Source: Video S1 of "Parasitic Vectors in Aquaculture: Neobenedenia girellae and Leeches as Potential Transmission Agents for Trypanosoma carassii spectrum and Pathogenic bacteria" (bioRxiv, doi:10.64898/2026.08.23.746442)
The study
The authors survey disease outbreaks in marine fish farms in southeast China and ask how a blood trypanosome, Trypanosoma carassii spectrum, might pass between fish. They examine leeches and a skin-dwelling monogenean flatworm, Neobenedenia girellae, collected from diseased fish, and also run a cohabitation experiment with leeches and largemouth bass.

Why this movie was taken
It belongs to an in vitro assay on the flatworm. An adult N. girellae was gently detached from an infected host fish with plastic forceps and put on a glass slide in a drop of sterile seawater. Then 10 µl of fish blood containing T. carassii spectrum (about 10^8 per ml) was applied to the worm's surface. It was filmed live at low magnification with an Olympus SZX16 dissecting microscope and digital camera. Single panel; no fluorescent marker or stain is described. The dark corners are the edge of the round field of view. No clock, labels or scale bar are visible in the frames supplied; frame interval and real duration are not stated.

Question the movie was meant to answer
How does the worm behave when surrounded by blood containing trypanosomes, and does it take any of it up?

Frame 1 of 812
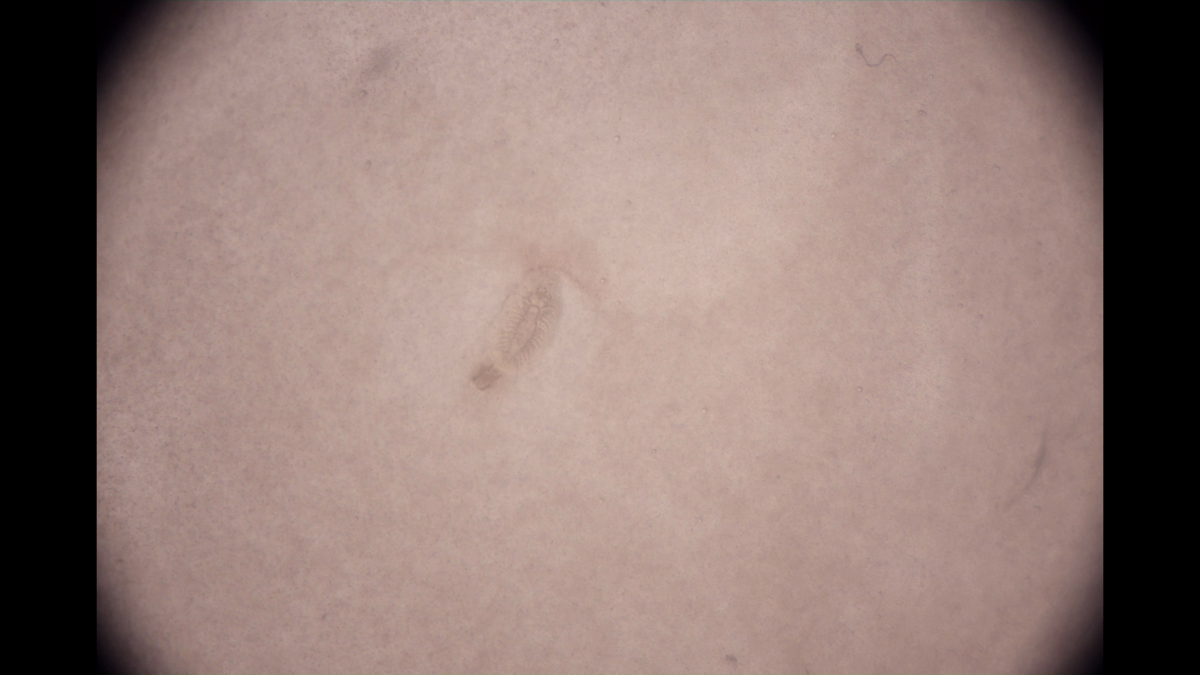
The system is an adult *Neobenedenia girellae*, a capsalid flatworm that lives on fish skin, now lying in seawater with infected fish blood around it. Capsalids hold on with a posterior muscular disc, the haptor, armed with hooks, while the front end carries adhesive organs and a mouth. This species is known as a grazer on mucus and epidermis [PMC8538979]: a muscular pharynx draws food into two gut branches that end blindly, with no anus. Blood is therefore not its standard meal, and the assay asks whether the worm will swallow it, which could bring *Trypanosoma carassii* spectrum into its gut.

The worm is intact and moderately extended. The compact, darker knob joined by a narrow waist is probably the haptor, drawn together, which puts the head at the opposite end. Through the unstained body, a branched pattern fringes a paler midline; its layout suits gut pouches, though yolk glands follow the same course. A reddish arc, probably blood, lies against the presumed head, and a fainter tint, probably thinly spread blood, covers the surroundings. A paler zone already surrounds the worm on both sides, perhaps cleared by earlier movement. The body interior is pale, giving no clear sign of ingestion. The trypanosomes are too small to resolve here, and one frame cannot show whether the worm is moving or feeding.

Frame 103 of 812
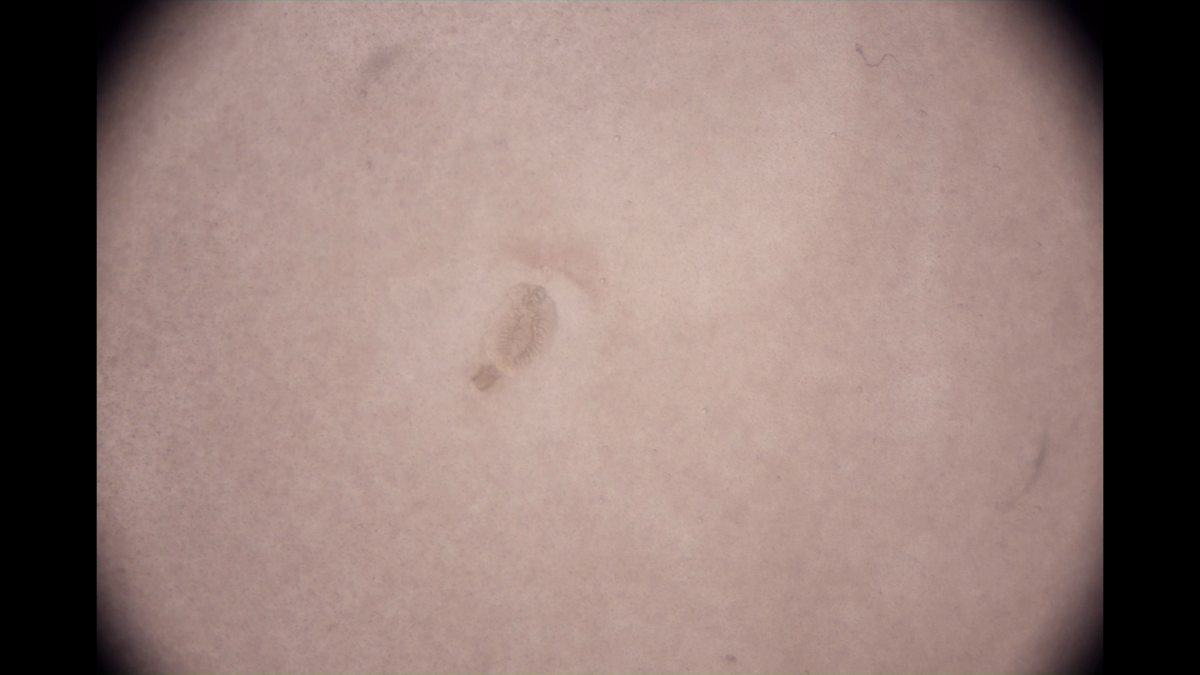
The worm is alive and anchored at its rear, and it is probing the water around that anchor. The knob stays in place while the body stretches, shortens and swings to either side, which strengthens its identification as the haptor, probably gripping the glass by suction. The worm first reaches forward so that its front end touches the blood, then pulls back, extends toward the other side, and ends short and broad. A flatworm has no rigid skeleton. Circular muscles probably lengthen the body and longitudinal ones shorten it, with one-sided contraction bending it.

With the head withdrawn, the blood stands out as an arc just beyond it, with clear water between. The arc and the clear zone were both there at the start and have changed little, so earlier sweeping may have pushed the blood outward. On a host, this tethered searching would help the worm find grazing sites, but here it could equally be a response to detachment or to the blood. The gut region has not reddened, so contact with blood has not yet become visible uptake.

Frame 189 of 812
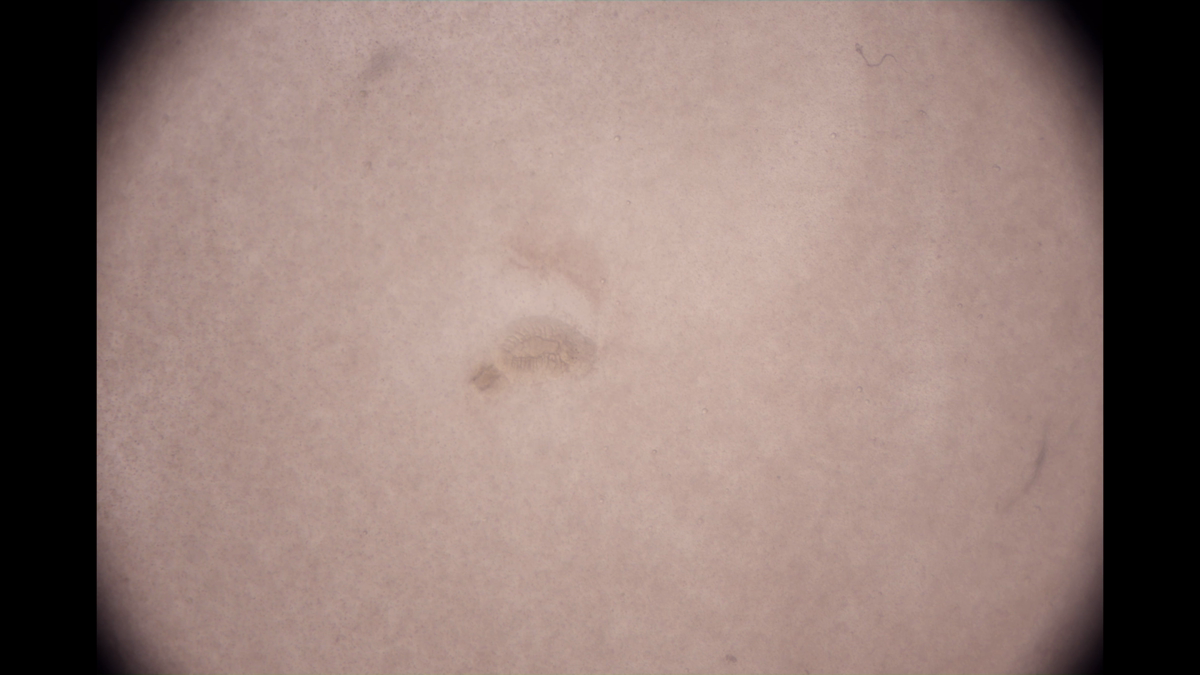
The worm keeps its rear anchorage and makes another search sweep, this time bringing its front end back to the blood. It first stays short and broad, then lengthens and narrows until its head meets one end of the blood arc. There the front margin looks wider and darker, perhaps because the head flattens and its adhesive organs test the glass. The worm then swings across, its tip touching the middle of the arc, and finally shortens and curves away to the far side, fastest in this last phase.

The clear zone lies within the head's reach and the blood remains along its outer edge, which supports the idea that sweeping pushes the blood aside. Swallowing could also remove some, but the gut region is still pale and no pharynx is seen protruding. The worm touches the blood and leaves without staying, so this looks more like probing than sustained feeding, though small sips would go unseen at this magnification.

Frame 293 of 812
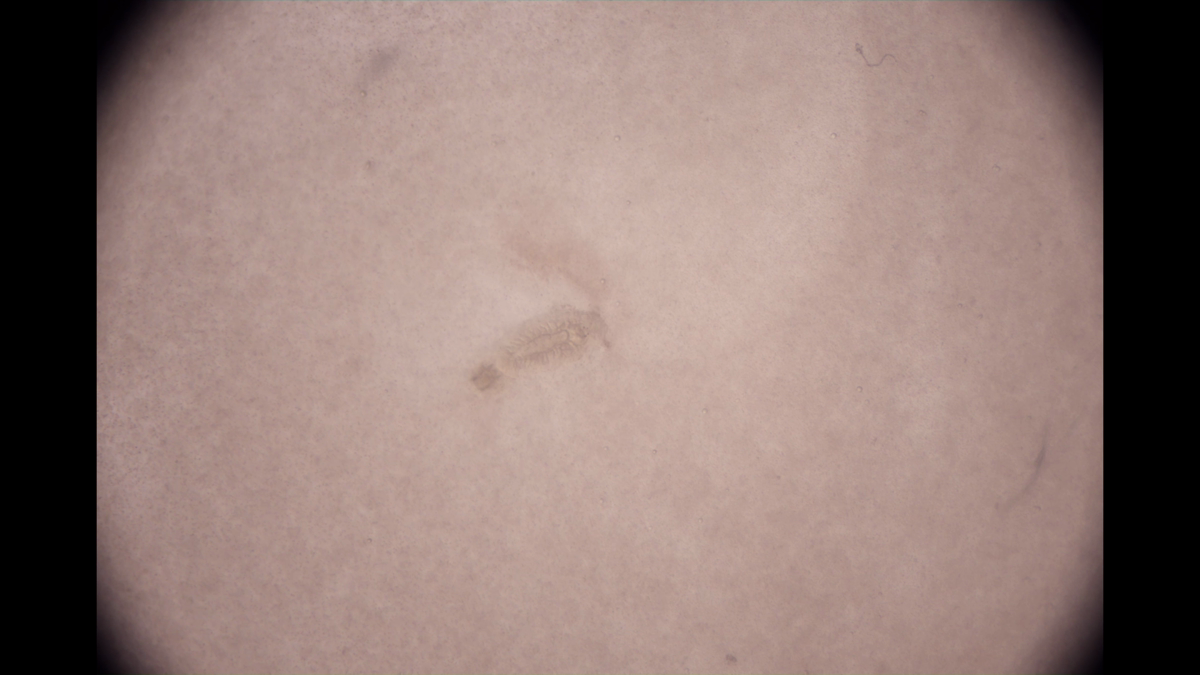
The worm has stopped sweeping and now holds its front end beside one thin end of the blood arc. From its short, curved posture it straightens and lengthens early in the interval, pivoting on the fixed haptor and pressing a dark front edge forward, then turns slightly toward the blood and makes only small adjustments. This pause differs from the earlier touch-and-leave probing and is the best posture for feeding so far.

A dark point projects from one side of the head. It keeps the same place while the head shifts beside it, close to where the front edge was pressed earlier in the interval. It is therefore probably material stuck to the glass, such as adhesive secretion, mucus or debris, more than a folded part of the head. A brief front hold would steady the mouth on a host, but it could also be the start of a step.

The blood's thin end now reaches the head, while the rest of the arc persists. Ingestion could draw blood inward, but drift or the worm's own approach would look similar. The branched interior remains pale brown, without a visible red filling, so uptake is possible but not shown.

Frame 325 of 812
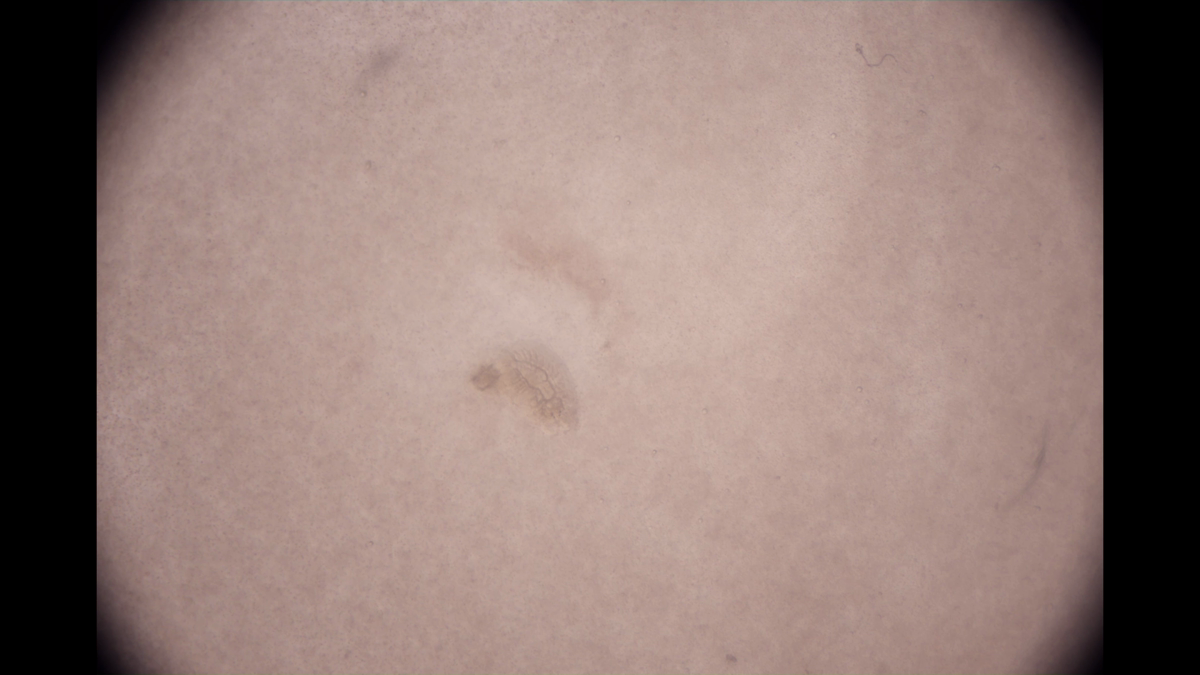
The worm lets go with its front end and turns away from the blood, so the hold ends without visible feeding. It keeps the posture briefly, then shortens and broadens, pauses with a rounded front, and finally bends quickly away from the arc while the haptor stays fixed. Longitudinal muscles probably shorten the whole body first; stronger contraction along the inner side then makes the curve.

The dark speck beside the head stays exactly where it was as the head leaves, so it is not part of the worm. It is probably mucus, adhesive secretion or debris on the glass, which fits brief front-end contact there without proving attachment.

The blood arc keeps much the same form after the worm leaves, giving no sign that a large amount was swallowed. The gut-like branching looks darker along the bent body, but shortening would pack the tissue more densely, and no distinct red filling appears. The withdrawal could be avoidance or simply another search sweep.

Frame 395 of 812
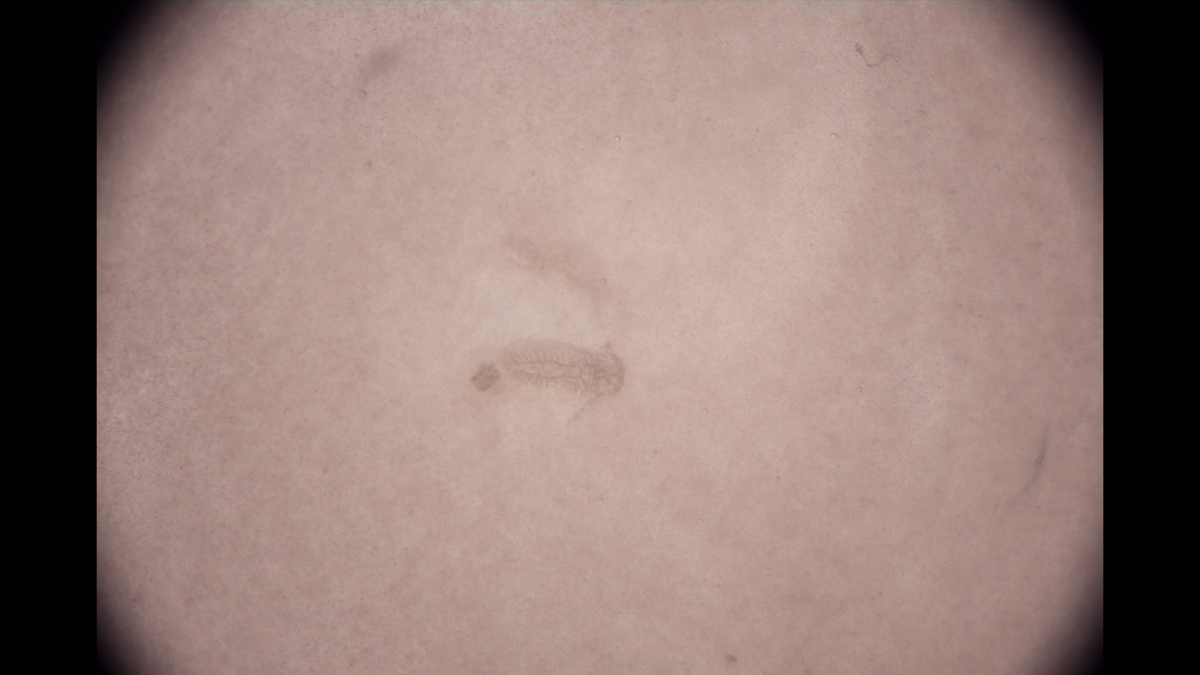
The worm finishes its turn away and swings back, so the withdrawal was probably one half of a search sweep rather than lasting avoidance of blood. Around the fixed haptor it first bends further from the arc, recoils quickly, then lengthens more gradually until its rounded front reaches the speck left earlier, just short of the blood.

As the head moves off, a fine strand is drawn out behind it. Its far end stays about where the head had been, so it is probably mucus or adhesive secretion stuck to the glass, though a trailing body fold is possible. Capsalids secrete adhesive from the head, and this would fit brief front-end contact.

Stretching probably thins the body, so two long lines with side branches, likely the gut limbs, show more clearly. They remain brown without red filling, and the arc is little changed. The ground the body has just covered, on the side away from the blood, was already pale at the start and is now only slightly paler. Wiping by the body is the simplest explanation for this small further clearing.

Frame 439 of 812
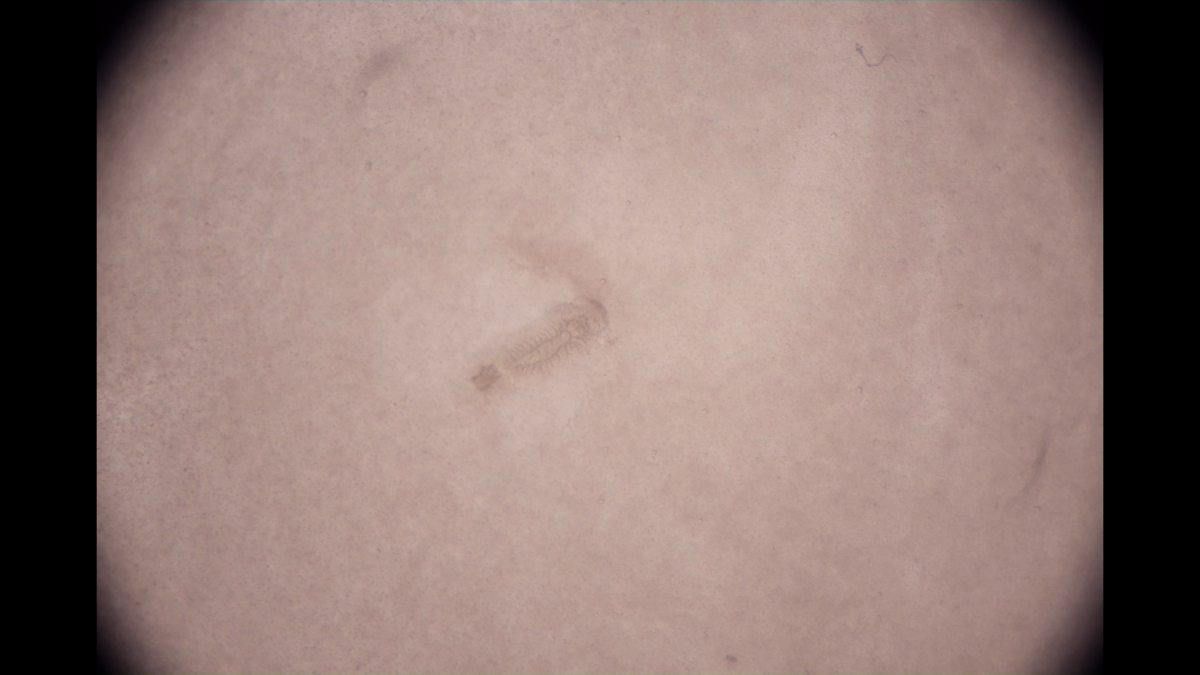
The worm completes its return sweep and brings its front end back to the thin end of the blood arc beside the speck, so it keeps revisiting the blood after turning away. It first lingers by the speck, then shortens a little and pivots quickly about the fixed haptor. After a near pause it lengthens again, and its head bends at the tip until it meets the blood. Circular muscles probably drive this last reach, while one-sided contraction turns the head.

The speck stays behind beside the head. A dark, curved front margin now appears clear of it, so this margin belongs to the worm; the front edge may be bending down or tilting, and adhesive organs pressing on the glass remain a guess.

The end of the arc has barely moved, so the worm came to the blood rather than drawing it in. The gut-like branching is still brown, and neither pharynx protrusion nor swallowing is visible; this is renewed contact, with feeding still unproven.

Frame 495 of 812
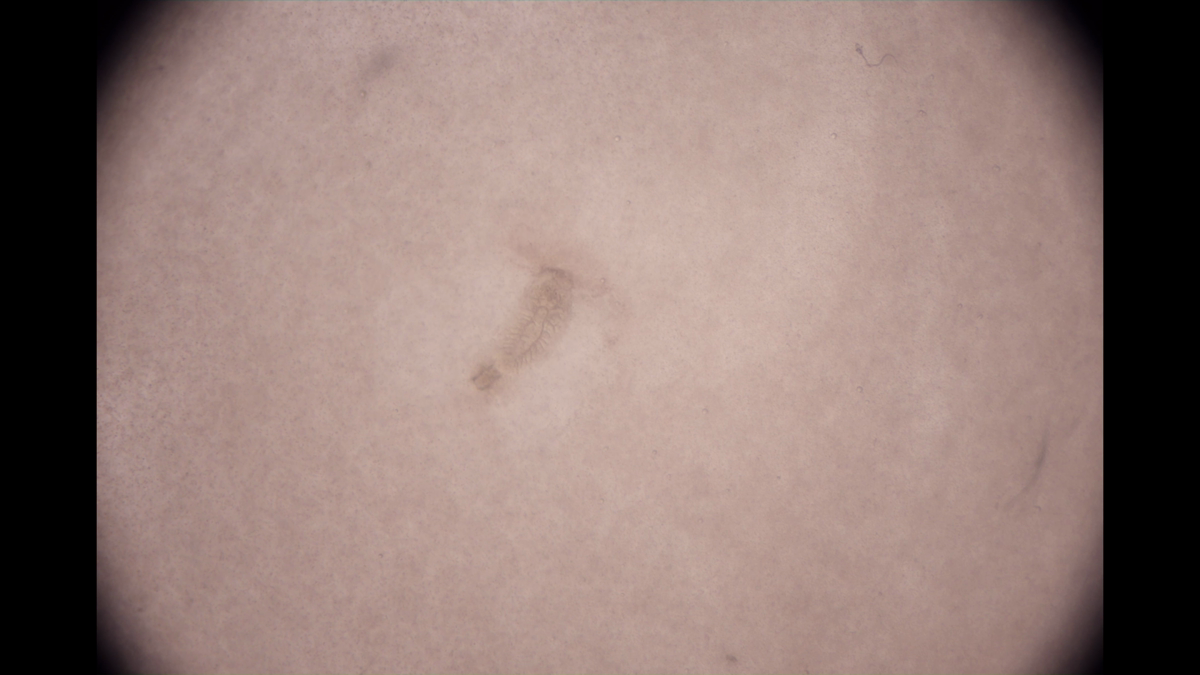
The worm holds at the near end of the blood, then shifts its front end to a new contact farther along the arc, so it is now working along the blood rather than leaving it. For most of the interval it stays stretched, making small reaches at the head. It then shortens quickly, curving toward the arc's middle, and re-extends until its head meets the blood there, with the haptor still fixed.

The dark front margin is present during both contacts but absent while the head is rounded and drawn back. This supports a contact posture, probably the front edge folding or pressing on the glass, and weakens the speck as its cause. Faint strands remain at the first site, consistent with secretion or blood-stained mucus.

A rounded darker area behind the head may be the pharynx. The arc's near end looks thinner, which swallowing or disturbance by the head could explain; the gut-like branches still show no red filling.

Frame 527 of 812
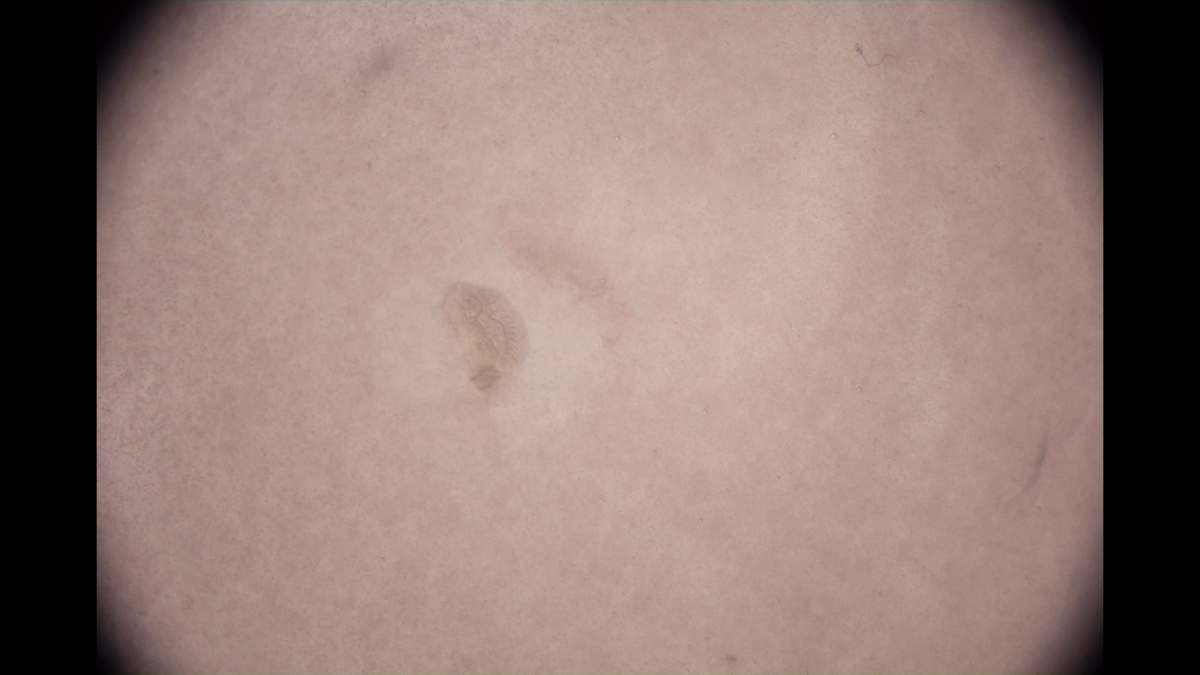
The worm breaks off its contact with the middle of the blood arc and turns away, repeating the sequence of its earlier withdrawal: shorten, pause, then bend. Its body shortens and broadens quickly as the head leaves the blood, swings part-way around the fixed haptor, stays almost still for a while, and then curves sharply away at the end. Longitudinal muscles probably contract on both sides first and then more strongly on the inner side. The repetition suggests a stereotyped search movement, although avoidance of blood remains possible.

The dark front margin disappears as soon as the head pulls back and rounds off, which further supports its being a contact posture.

The arc remains continuous where the head had touched it, with no obvious gap, so any swallowing there was probably small. The gut-like branches spread out on the broadened body and are easier to follow, but they remain brown without distinct red filling. Uptake is still unproven.

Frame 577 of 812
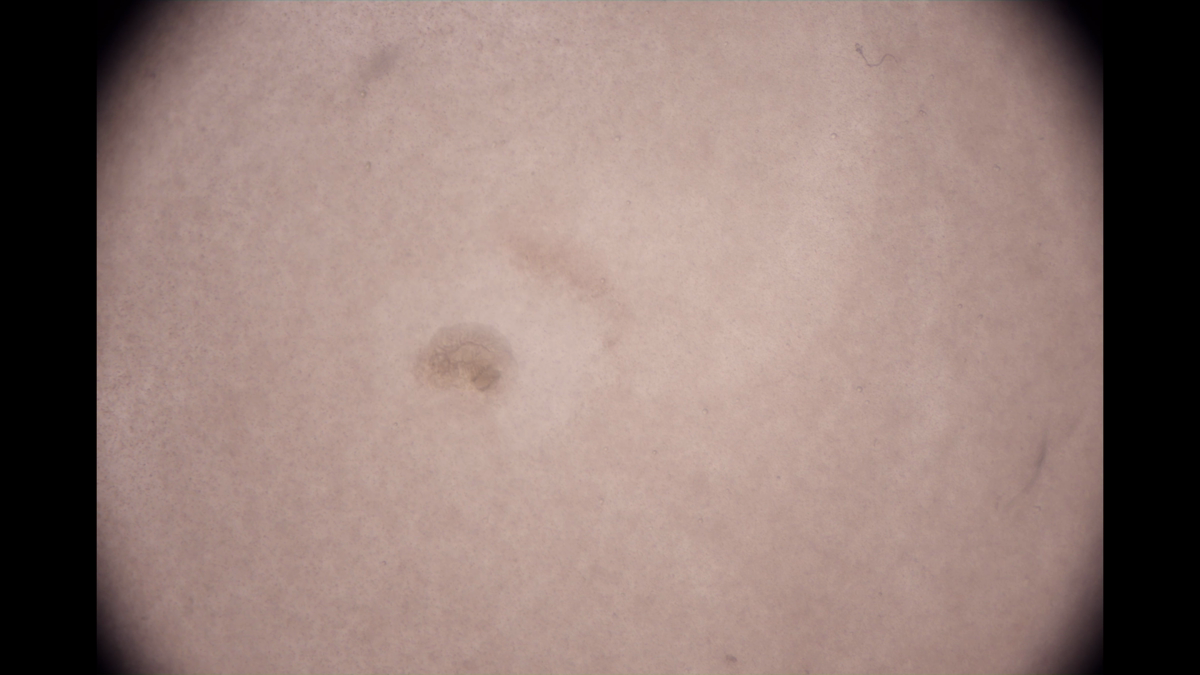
The worm carries its turn much further, curling around the fixed haptor until its head lies almost beside its own rear, on the side away from the blood. It does this in steps: it straightens slightly, bends quickly, holds nearly still with a small re-extension, then swings on and ends in a tight, short curl. Stronger longitudinal contraction along the inner side probably makes the curl, while the stretched outer margin stays smoothly rounded. This carries the head over the other half of the cleared area, which fits a wide search around one anchor, although moving away from blood is still possible.

A rounded structure just behind the head becomes clearer as the body bends, in the place expected for the pharynx, so that identification gains some support; it is not protruded. The blood arc persists without the worm, and the folded body darkens only to brown, as expected from thicker tissue. Uptake remains unproven.

